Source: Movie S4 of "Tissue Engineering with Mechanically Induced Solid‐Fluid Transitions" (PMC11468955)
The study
The authors build small tissues in vitro from a collagen type I gel covered by a layer of MDCK II (dog kidney epithelial) cells. They apply mechanical and light-based manipulations and test how the cell layer and the tissue shape respond.

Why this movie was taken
It belongs to the experiments on light-targeted cell killing. Tissues were placed in 20 µM blebbistatin, which becomes phototoxic under blue light. A chosen region at the central boundary of the tissue was exposed to 460 nm light through a digital micromirror device, then the medium was replaced. The cell line used for live light-sheet imaging carries H2B-eGFP (nuclei) and mCherry-actin. This greyscale view is a single channel, most likely H2B-eGFP, as the matching figure shows nuclei. Growth factor treatment is not mentioned for this movie. Light-sheet microscopy, one image every 30 min; the printed clock (h:min) runs from 00:00 to 14:30. The delay between illumination and 00:00 is not stated. Scale bar 50 µm.

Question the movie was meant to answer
What happens to the cells in and around the illuminated region over the following hours?

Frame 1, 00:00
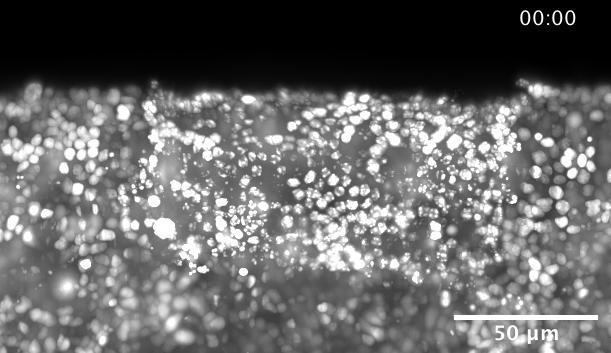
The tissue is a collagen I gel carrying an MDCK II sheet, in which cells are normally held together by cadherin junctions, pull on one another through actomyosin, and rest on the matrix through integrins. In other work, MDCK neighbours expel dying cells by combining basal crawling protrusions with actomyosin cables [PMC7810754]. Here blebbistatin, a myosin II inhibitor, served as a light-triggered poison: blue light converts it and generates reactive oxygen species [PMC4886532], so damage should stay largely where the light fell. The movie tests whether death stays confined, and whether the survivors clear and re-cover the patch.

Death is already well advanced at 00:00. In a block roughly 125 µm wide at the tissue's free edge, most nuclei have shrunk into dense, intense grains or broken into clusters of fragments, if this is H2B-eGFP as expected. That indicates chromatin condensation and nuclear break-up, suggestive of apoptosis, though nuclei alone cannot exclude other forms of death. The flanking and deeper cells mostly keep smooth, oval nuclei, and the transition spans only a few cells, consistent with patterned light rather than general drug toxicity. The dead cells still occupy the patch. Scattered compact, intense nuclei outside could be mitotic or dying cells.

By the printed bar, healthy nuclei are only about 3.7 µm across, against about 6.7 µm in the paper's migrating-sheet movie, so distances here may be underestimated nearly twofold.

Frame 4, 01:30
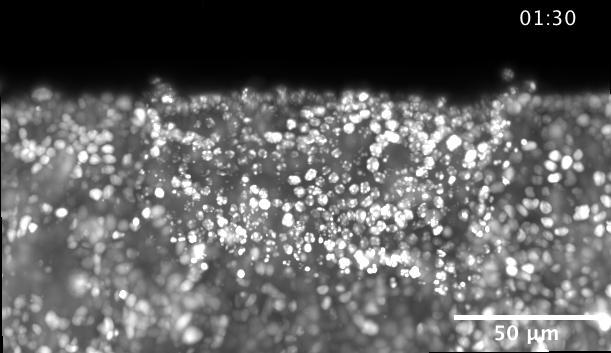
The survivors have begun to close in on the dead patch and are still dividing beside it. Nuclei in both flanks shift steadily toward the patch, each by about 5-6 µm over 90 min and fastest in the first 30 min, while dead nuclei inside hardly move relative to one another. Opposite flanks converge, so this is not drift of the whole tissue. The cells are probably crawling in collectively, or being drawn in by contractility recovering after blebbistatin washout; nuclei alone cannot tell which.

Just outside the right margin, one cell separated its chromosomes into two parallel plates at 01:00 and formed two small, dimmer daughter nuclei by 01:30. In the left flank another pair of plates is also visible at 01:00. So at least some nearby cells on both sides escaped lethal damage and still divide their chromosomes, though cytokinesis is not shown.

Within the patch, chromatin stays fragmented and dims, a large clump at the left margin disappears, and debris protrudes at the corners. That suggests breakdown and early shedding, though bleaching may add to the dimming. Death has not visibly spread.

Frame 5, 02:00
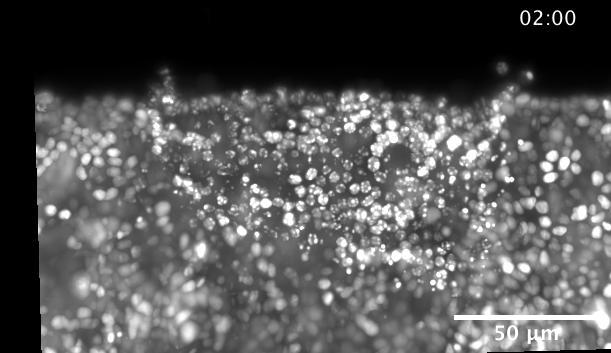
The survivors keep converging on the patch, both flanks by about another 1-1.5 µm in 30 min, while the middle of the patch hardly moves. Debris at both outer corners protrudes 2-3 µm farther, so some dead material is being pushed or released outward beyond the free edge.

The corpses in the patch's deep left corner have dropped out of view. Clumps of condensed and fragmented nuclei present there at 01:30 have largely gone, and smooth, oval nuclei show instead. Advancing neighbours could have squeezed out, undercut or engulfed them, but clearing so many cells within 30 min would be fast. The deep left tissue as a whole has lost about a quarter of its fine contrast since 00:00, while the deep right flank has not, so a shifted or tilted imaging plane is at least as likely. The deep margin of condensed nuclei also appears nearer the free edge, with the same doubt.

Most of the patch interior remains packed with dead nuclei, and no new death is evident in the flanks.

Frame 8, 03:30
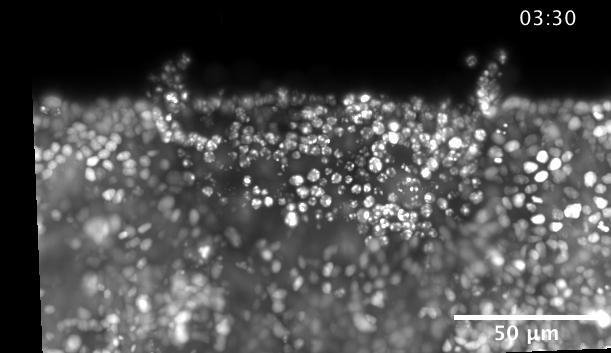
The survivors close on the dead patch from both flanks at similar pace, about 4-5 µm on each side since 02:00, slower than in the first hour. Landmark dead nuclei mid-patch barely shift, so living cells are moving relative to the corpses, probably over the collagen beneath or beside them. Debris stacks into a line along the left front and into columns at both outer corners, which lean inward as the flanks advance. This favours squeezing or undercutting at the margins, though engulfment cannot be excluded.

Shedding is also becoming visible. From 02:30, faint, blurred, round bodies appear in the medium facing the patch but not beyond the flanks, and they stay close to the free edge. They are probably dead cells that have come off and lie out of the imaging plane.

At the deep side, the row of condensed nuclei thins and is gone from view by 03:30, with blurred, smooth nuclei where it was. Because fine contrast in the deep left flank has fallen to about half, focus loss probably explains much of this, and no advance of a deep front can be measured. The centre remains uncleared, and death has not visibly spread.

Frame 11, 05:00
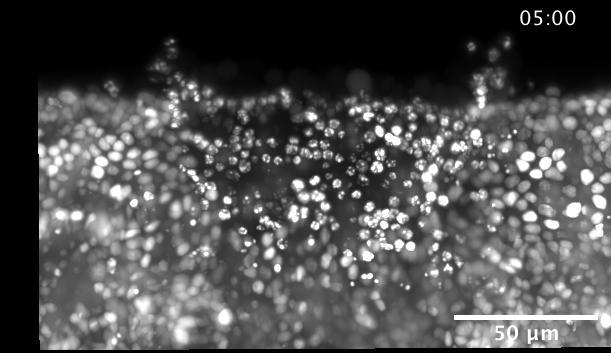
The dead cells at the patch's deep side are still there. They seemed to thin further until 04:30, but at 05:00 dense and fragmented nuclei are visible there in numbers, including at the deep left corner, while nuclei in the left flank and the deep patch sharpen together. That points to the imaging plane returning rather than to spreading death, and it means the deep margin had not been cleared.

Both flanks give firmer evidence of closure. Before the refocusing, left-flank nuclei had moved inward about 3-5 µm and the debris line near the free edge moved with them, with smooth nuclei behind it; right-flank nuclei moved about 2 µm, and mid-patch corpses barely moved. The outer debris columns are loosening and extending outward, and more blurred, round bodies collect in the medium along the patch's free edge, one of them prominent from 04:30. Both are consistent with shedding.

At the deep margin, oval nuclei now lie among condensed ones, so survivors may be infiltrating between or beneath the corpses, or the plane may cut through overlapping layers. Most of the patch remains uncleared.

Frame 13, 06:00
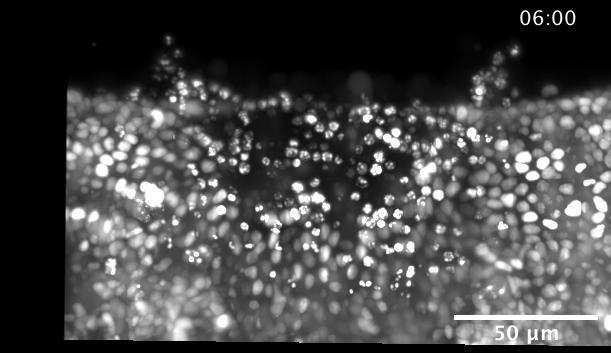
The survivors now appear to be infiltrating the dead patch rather than pushing it ahead as one mass. In the left flank, the line of fragmented nuclei breaks into scattered pieces, and smooth, oval nuclei lie between and ahead of them by 06:00. At the free edge, smooth nuclei extend inward past both debris columns, while those columns keep nearly the same position. Mid-patch corpses also barely move, but those in the sharply focused outer half of the patch have become about a fifth fewer since 05:00. The survivors are probably crawling over the collagen beneath loosely attached dead cells, lifting them off; without the actin channel or depth views, that remains a guess.

At the deep margin, condensed nuclei thin out and oval nuclei become more evident among them. The rest of the field stays fairly sharp, so this looks more like replacement than focus loss, though a small plane shift could contribute.

In the left flank, a saturated mass larger than a nucleus appears between 05:30 and 06:00 where a compact nucleus lay beside granular fragments; the other intense nuclei next to it stay separate. It could be a dying or rounded cell, or shed material coming into the plane. The centre remains uncleared.

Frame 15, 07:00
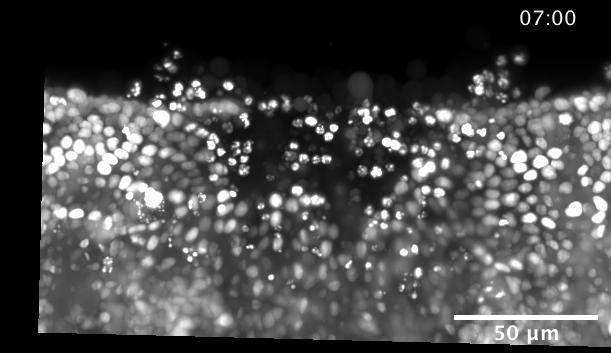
The survivors now form clearer fronts around a shrinking island of dead cells. At mid-depth, smooth nuclei from the two flanks stand roughly 65-70 µm apart, against an initial block of about 125 µm. Behind the left front, scattered fragments disappear and closely packed oval nuclei fill the space, while the leading string of debris barely moves. On the right, smooth nuclei border the gap diagonally. Established flank nuclei shift only about 1 µm, and mid-patch corpses stay put, so the advance probably comes from cells near the margin spreading beneath or between corpses, with fragments being shed or engulfed.

At the deep margin, smooth nuclei increasingly replace condensed ones. Much of this appears after 06:30, when the view shifts and the deepest tissue blurs, so its extent is uncertain. Dark spaces between the remaining corpses may be uncovered collagen, but unlabelled or out-of-focus cells cannot be excluded.

The saturated mass in the left flank persists, with granular fragments beside it, suggesting local death there; its cause is unclear.

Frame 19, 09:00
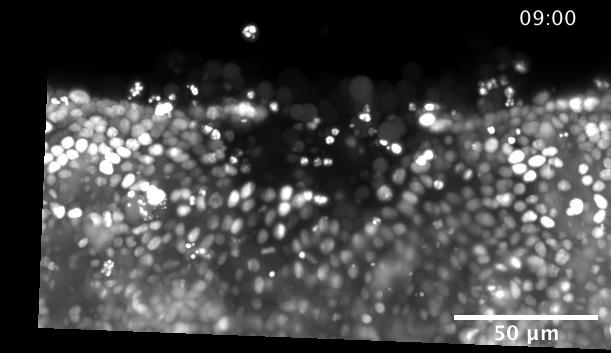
Corpse clearance now outpaces re-covering. The condensed and fragmented nuclei in the outer half of the patch fall to about half their number in two hours, most steeply between 08:00 and 08:30, while survivors' fronts advance only a few micrometres. Sharp flank nuclei persist, so focus loss cannot explain it, though dim, blurred bodies in the gap may be corpses or cells out of plane. The dead disappear piecemeal where they sit, while a central row of three stays fixed, so detachment or engulfment fits better than sweeping by the fronts. From 08:00, one fragmented nucleus sits in the medium above the tissue and appears to drift along it by tens of micrometres, directly supporting shedding for at least some.

Near the left free edge, a smooth, saturated nucleus turns lobed and bulges past the edge between 07:30 and 08:30. It is probably a late-dying cell being extruded, though debris lying over it could look similar.

On the deep right, smooth nuclei replace condensed ones, but that region also blurs, so the change is uncertain. The mid-depth gap is now roughly 55-60 µm, probably bare or thinly covered collagen. Thin paired plates in the left flank at 07:30 and a compact bar at the deep margin at 09:00, probably a metaphase plate, suggest that division is still contributing cells.

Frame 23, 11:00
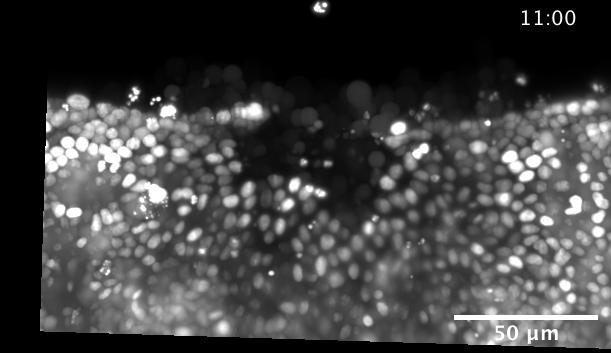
The survivors now re-cover the wound fastest along the free edge, led from the right. There, a smooth, intense front nucleus advances steadily by about 10 µm in 2 h, followed by smooth nuclei stretched along its path. The blurred left-edge cluster shifts inward only 2-3 µm, and the mid-depth gap stays near 55 µm. This resembles crawling along the tissue border, although an actin cable could also pull the edge; without the actin channel, neither is established. The deep front creeps about 2-4 µm toward the free edge relative to the stationary corpse row.

Corpse clearance continues piecemeal: scattered fragments fade, the middle corpse of that row disappears, and the right debris column dims. The free-floating fragmented nucleus drifts farther from the tissue, supporting shedding, while fading within the living flanks could reflect engulfment or degradation.

Survivors are completing mitosis around the wound. The bar seen at the deep margin at 09:00 is replaced at 09:30 by two small nuclei, one on either side of it, which persist to 11:00. Paired plates appear nearby at 10:00, and in the left flank an intense nucleus splits into two plates at 10:30 and two nuclei by 11:00. Death has not visibly spread.

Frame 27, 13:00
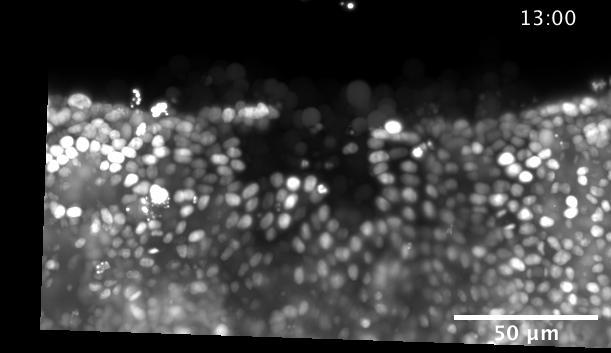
The right-flank survivors have now turned an oblique front into a steep, ordered one: cells just below the free edge advance by about 5-11 µm and stack into a file, while the edge leader I highlighted at 11:00 gains only about 2 µm. This looks like followers catching up with a leader. They pass a two-lobed condensed nucleus that barely moves, then breaks up by 13:00, favouring active migration around or beneath corpses over bulk tissue drift.

The left front hardly moves, apart from its free-edge cluster extending a few micrometres, so closure is asymmetric. The upper mid-depth gap narrows to roughly 40 µm, and a smooth nucleus appears inside it from 12:30, perhaps a scout cell or one entering the plane. The deep-right notch stays open.

Well behind the right front, one nucleus compacts at 11:30 and separates into two by 12:00; paired plates at 13:00 suggest another anaphase. Division probably helps supply cells, while the remaining central corpses fade and new fragments drift in the medium.

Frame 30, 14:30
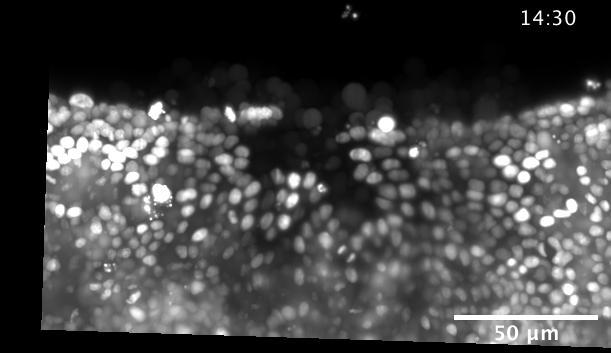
The right-flank survivors still lead the re-covering, but their ordered file is breaking up as cells near the free edge pull ahead. Upper cells move inward about 6 µm, mostly before 14:00, then slow. Cells deeper in the file hardly move, leaving the deep-right notch open. The possible scout rises 3-4 µm toward the free edge and now sits next to these cells, ahead of the saturated former leader. Uneven crawling or pulling along the border could produce this; the left front gains only 1-2 µm.

Survivors keep dividing: in the right flank, paired plates at 14:00 give two compact nuclei by 14:30, when another anaphase appears at the deep margin. A left-edge nucleus has just become compact, either dividing or dying.

By the movie's end, killing has stayed largely confined and most corpses are gone, probably shed at least in part, but a gap of about 35 µm remains at upper mid-depth. Clearance has therefore outpaced closure.

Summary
In this MDCK sheet on collagen I, blue light turns blebbistatin into a local poison. The neighbours outside the light remain able to move and divide. At 00:00, most nuclei in a block about 125 µm wide at the free edge are already condensed or fragmented, suggesting apoptosis. Both flanks then converge at similar speed, about 5-6 µm each by 01:30 and roughly 15 µm or more by 06:00, and slow sharply. Cells divide in both flanks by 01:00. From 02:30, blurred round bodies collect in the medium facing the patch, probably shed corpses. Apparent clearing at the deep side before 05:00 was probably largely focus loss. From 05:00 to 07:00, smooth nuclei appear among the corpses, suggesting that survivors infiltrate beneath or between them. Corpses in the focused outer half fall by about three quarters by 09:00, most steeply at 08:00-08:30, while a fragmented nucleus drifts in the medium. Closure then becomes asymmetric: the right flank leads along the edge by 11:00 and files inward by 13:00. At 14:30 an upper mid-depth gap of about 35 µm remains. Crawling seems likely, but actin is not shown. Printed-bar distances may be nearly twofold too small, because healthy nuclei measure only about 3.7 µm.

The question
The movie answers this partly. Cells in the illuminated block die: their nuclei are already condensed or fragmented at 00:00, and most are gone by 09:00-11:00. Cells around it largely survive, divide (01:00, 09:30, 10:30, 12:00, 14:30) and advance into the patch, without clear spreading of death beyond a few possible late deaths in the left flank. Re-covering is incomplete at 14:30. Death itself started before the movie, so its timing and type are not shown. Floating and blurred bodies support shedding for some corpses, but one nuclear channel cannot measure how many are shed rather than engulfed, or separate crawling from an actin cable, or bare collagen from out-of-focus cells. Shifts of the imaging plane weaken the deep-margin evidence, before 05:00 and again after 06:30. No control without blebbistatin or light is included here.

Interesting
First, corpses disappear where they sit, before living nuclei reach many of them (05:00-09:00). Loss of adhesion to collagen could release them without neighbours squeezing them out; thin basal protrusions arriving ahead of the nuclei could also do it. I am moderately sure of the timing, less of the mechanism. Full depth stacks with a membrane label and annexin V, plus counts of floating debris, would separate detachment from engulfment.

Second, the flanks converge about equally at first, but after 09:00 the right closes faster, led near the free edge. Leader-follower migration or an edge cable could explain this. The late asymmetry is fairly clear, but one tissue could be a chance case. Replicates with mCherry-actin, and local inhibition of Rac or myosin II, would test it.

Third, a saturated nuclear mass with granular fragments appears in the left flank within 30 min, by 06:00, and persists to 14:30, and a nucleus at the left edge turns lobed and bulges out at 07:30-08:30. These could be late deaths, trapped or settled debris, or a cell that has engulfed corpses; I am unsure. Residual blebbistatin under the imaging light is one possible cause. Caspase-3 and lysosome markers would help, with unlit controls to show whether it is treatment-related.

